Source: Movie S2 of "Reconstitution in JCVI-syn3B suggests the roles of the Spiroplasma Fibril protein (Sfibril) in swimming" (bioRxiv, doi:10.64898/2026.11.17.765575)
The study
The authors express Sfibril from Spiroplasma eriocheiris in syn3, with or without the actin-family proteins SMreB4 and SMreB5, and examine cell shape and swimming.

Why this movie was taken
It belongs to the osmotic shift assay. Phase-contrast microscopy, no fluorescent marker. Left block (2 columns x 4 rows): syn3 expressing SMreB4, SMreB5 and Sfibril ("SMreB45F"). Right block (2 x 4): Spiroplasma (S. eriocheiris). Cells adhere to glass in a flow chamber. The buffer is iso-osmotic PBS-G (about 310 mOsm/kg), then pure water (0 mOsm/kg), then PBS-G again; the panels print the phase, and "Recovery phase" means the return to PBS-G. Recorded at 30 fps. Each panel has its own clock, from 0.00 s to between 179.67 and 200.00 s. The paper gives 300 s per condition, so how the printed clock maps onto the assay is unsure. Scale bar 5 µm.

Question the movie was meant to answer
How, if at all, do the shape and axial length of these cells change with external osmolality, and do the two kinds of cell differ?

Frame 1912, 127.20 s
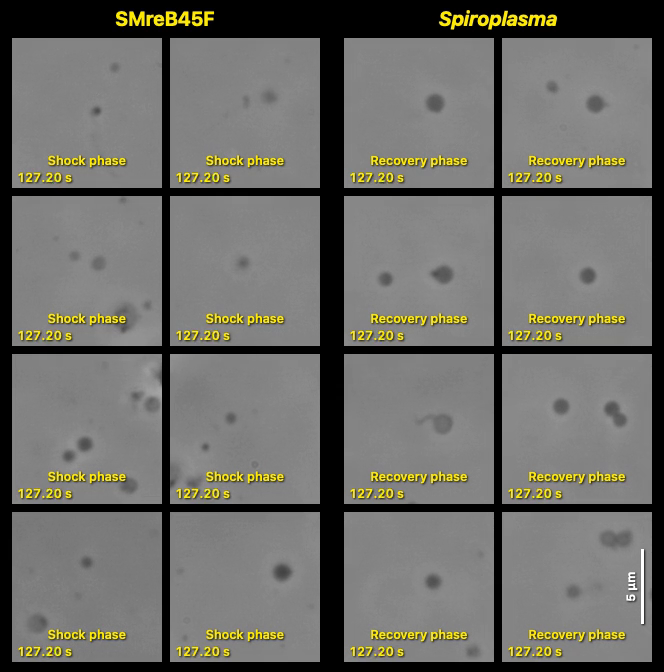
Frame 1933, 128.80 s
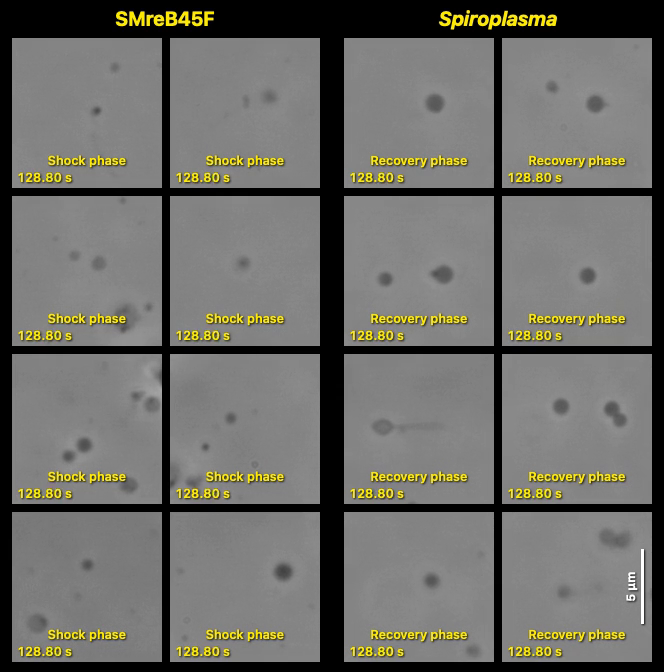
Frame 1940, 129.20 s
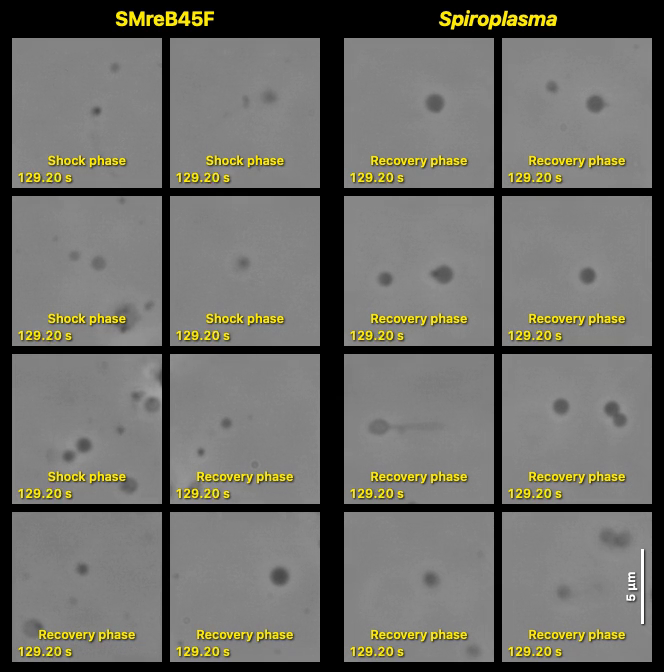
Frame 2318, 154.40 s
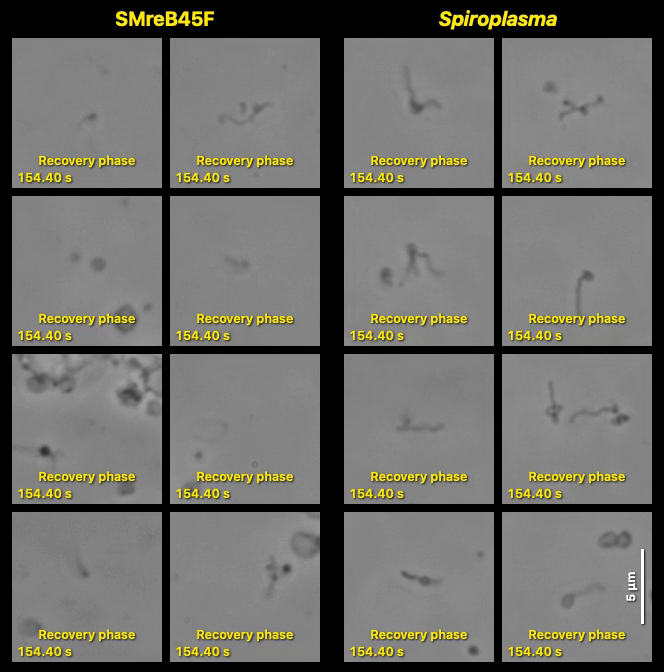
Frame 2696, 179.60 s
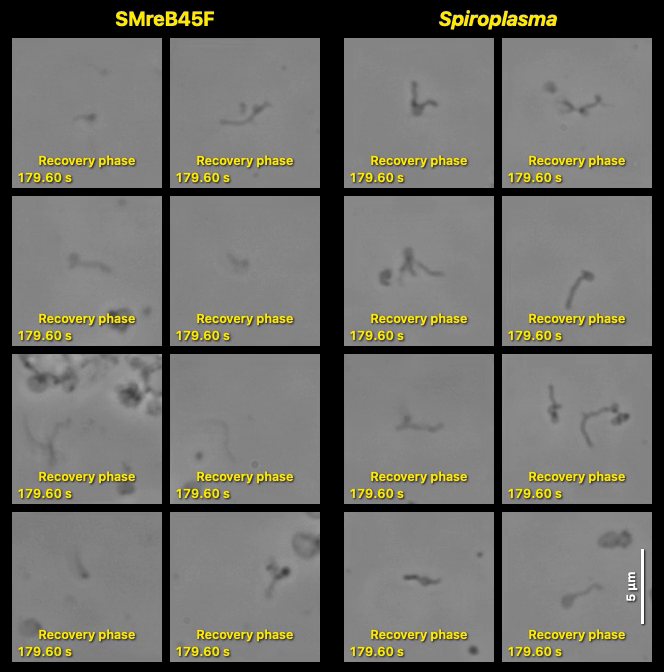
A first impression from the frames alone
Apparently lysed Spiroplasma ghosts still carry elastic, wavy tails and one remodels into a wavy body. Seen: both bodies turn pale around the water-to-PBS-G change and carry thin tails. The third-row body is drawn past the panel edge (over 6.5 µm) by 132.40 s, recoils to a wavy thread by 136.40 s with no clear round head afterward, and ends as a wavy body. The bottom-right one keeps a wavy tail on a rounded head to the end. Inference: if these cells really lost their contents, waviness and recoil would not need turgor or soluble energy supply, and could come from intrinsic curvature of a leftover ribbon. Slack membrane tubes, or resealed cells, remain possible.

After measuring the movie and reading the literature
Two emptied Spiroplasma ghosts put out bent tails
Two swollen Spiroplasma bodies that suddenly turned pale in water, as if they had leaked, had thin bent tails about 10 to 16 seconds before intact neighbours in the same recordings stretched out again, but two other pale bodies grew no tail and the bends are too long to show the cell's normal helix.

Three things the claim needs cannot be tested here: leakage, Fibril in the tails, and what happened between the clips.

Spiroplasma has no cell wall; an internal ribbon of Fibril and MreB is thought to set its helix. In pure water the cells swell into spheres and in returned buffer they stretch out. The first reader noticed two that paled yet carried wavy tails.

The paling is real. It affects 2 of 8 main Spiroplasma bodies, whose contrast falls from about 45 to 22-29 and does not return, while the other six stay at 41-46. The bottom-right cell pales in one 0.4 s step before the clip changes. Sudden, lasting, single-cell loss suggests leakage.

The order is the most interesting part. Bottom-right is pale and tail-less in five kept frames, where a tail as dark as the later one would have shown. Both pale cells have tails in the first Recovery frame, while neighbours in 3 of 3 same-clip panels lengthen only at 130-136 s. Pressure loss, not buffer return, may thus have released the tails. But the emergence was not filmed, and the bottom-left neighbour is 3% smaller after the clip change, so an early trace of buffer is possible.

Other evidence limits this. Two further bodies in the bottom-right panel paled in water and never made tails, so the count is 2 of 4; they were round before the shock. Bottom-right's head shrank as its tail appeared, third-row's did not. Grey bodies in Fig. 3A also stay round.

The mechanical claim is weaker still and rests on one event. The third-row object was drawn past 6.5 um with its right end fixed and recoiled within 0.4 s. A pulled membrane tube would do that. It began as a branched clump and its head may have been lost. Bends in the two tails are 1.2-1.6 um apart; intact bottom-left gives about 0.7 um. An intact recovered cell also lacks fine pitch, so this neither shows nor excludes a ribbon. Sticking to glass can explain why bottom-right's bend lasts.

Fibril-free ghosts in Movie S1 give no tail (syn3, 1 of 1) and a stub (SMreB45, 1 of 1), too few to decide.

I found no discussion of ghosts in the source paper. The nearest work, PMC9582952, already shows that ribbons keep their helix without membrane. What is left is the early tail on two paled cells, to be tested with a leakage dye and labelled Fibril filmed through the whole water phase.

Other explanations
1. Membrane tube pulled by flow from a limp vesicle with a stuck tip, recoiling by membrane tension. For: third-row right end stays fixed while the head runs off along the flow axis; recoil within 0.4 s. Against: bottom-right tail stays bent without being pulled straight. Fibril-free ghosts in S1: 0 of 1 and a stub in 1 of 1, too few. 45% for stretch and recoil (n = 1 event).
2. Bend frozen by sticking to glass. For: bottom-right near-static after about 131 s. Against: third-row tail hooked while apparently free at 120-128 s. 50% for the persistence to the end.
3. Leaked and resealed, energy remaining. For: third-row motion 2.1-2.7, similar to intact neighbours. Against: contrast not regained in 2 of 2. Flow or Brownian motion not excluded. 20%.
4. Focus, display or medium-index change. Against: 6 of 6 other main bodies keep contrast. Under 5%.
5. Final third-row thread is another cell of the clump, or the head broke off outside the panel. For: branched clump before shock. Against: fixed right end. 20%.
6. Incomplete retraction. Some dark bodies keep remnants in water (first-row right). Against: bottom-right seen tail-less for 5 kept frames. 5% for bottom-right, 30% for third-row, whose body had a nose before paling.
7. Buffer had already begun to arrive and leaky cells simply respond first. For: bottom-left area -3%. Against: no shrinkage in the two other neighbour panels until about 131 s. 25%.

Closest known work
Nearest: PMC9582952 (opened in passages). S. eriocheiris ribbons exposed by Triton keep a helix of about 700 nm like the cell; cells starved in PBS without glucose stay left-handed helices. Same: helical shape needs neither membrane nor fresh energy, so the reader's general inference is known. Differs: EM of detergent ribbons; no live osmotic ghosts. Left as new: tails on two osmotically paled cells before their neighbours re-extend.
PMC3931623 (opened in passages): S. melliferum lysed in distilled water plus sonication into empty vesicles. Same: lysis in water; differs: no tails described in the passages.
PMC8432965 (opened in passages): review; CCCP stops swimming. No osmotic ghosts in the passages.
PMC9663586, PMC7609405 (opened in passages): no osmotic ghosts in the passages.
PMC6068192 (not opened, abstract): Mycoplasma mobile ghosts move with ATP; another motility system.

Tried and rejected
Display scaling, focus or clip change as cause of paling: rejected (6 of 6 other main bodies stable). Exact duplicate frames: none among kept frames. Native pitch in ghost tails: not found in 2 of 2, though the same trace finds about 0.7 um in intact bottom-left; the recovered intact bottom-left cell also shows only broad bends, so absence does not single out ghosts. Fourier estimate dropped (2.66 um for intact bottom-left because of slow bending). Third-row head diameters after 129 s in a check are unreliable (masks took in tail or background). SMreB45F as a comparison: the second-row left body is pale in water (contrast 24) and elongates only after about 166 s, but bodies in that block vary from 20 to 58, so I could not say which are ghosts; if that one is, it is a tail that came late and counts against early release as a rule.

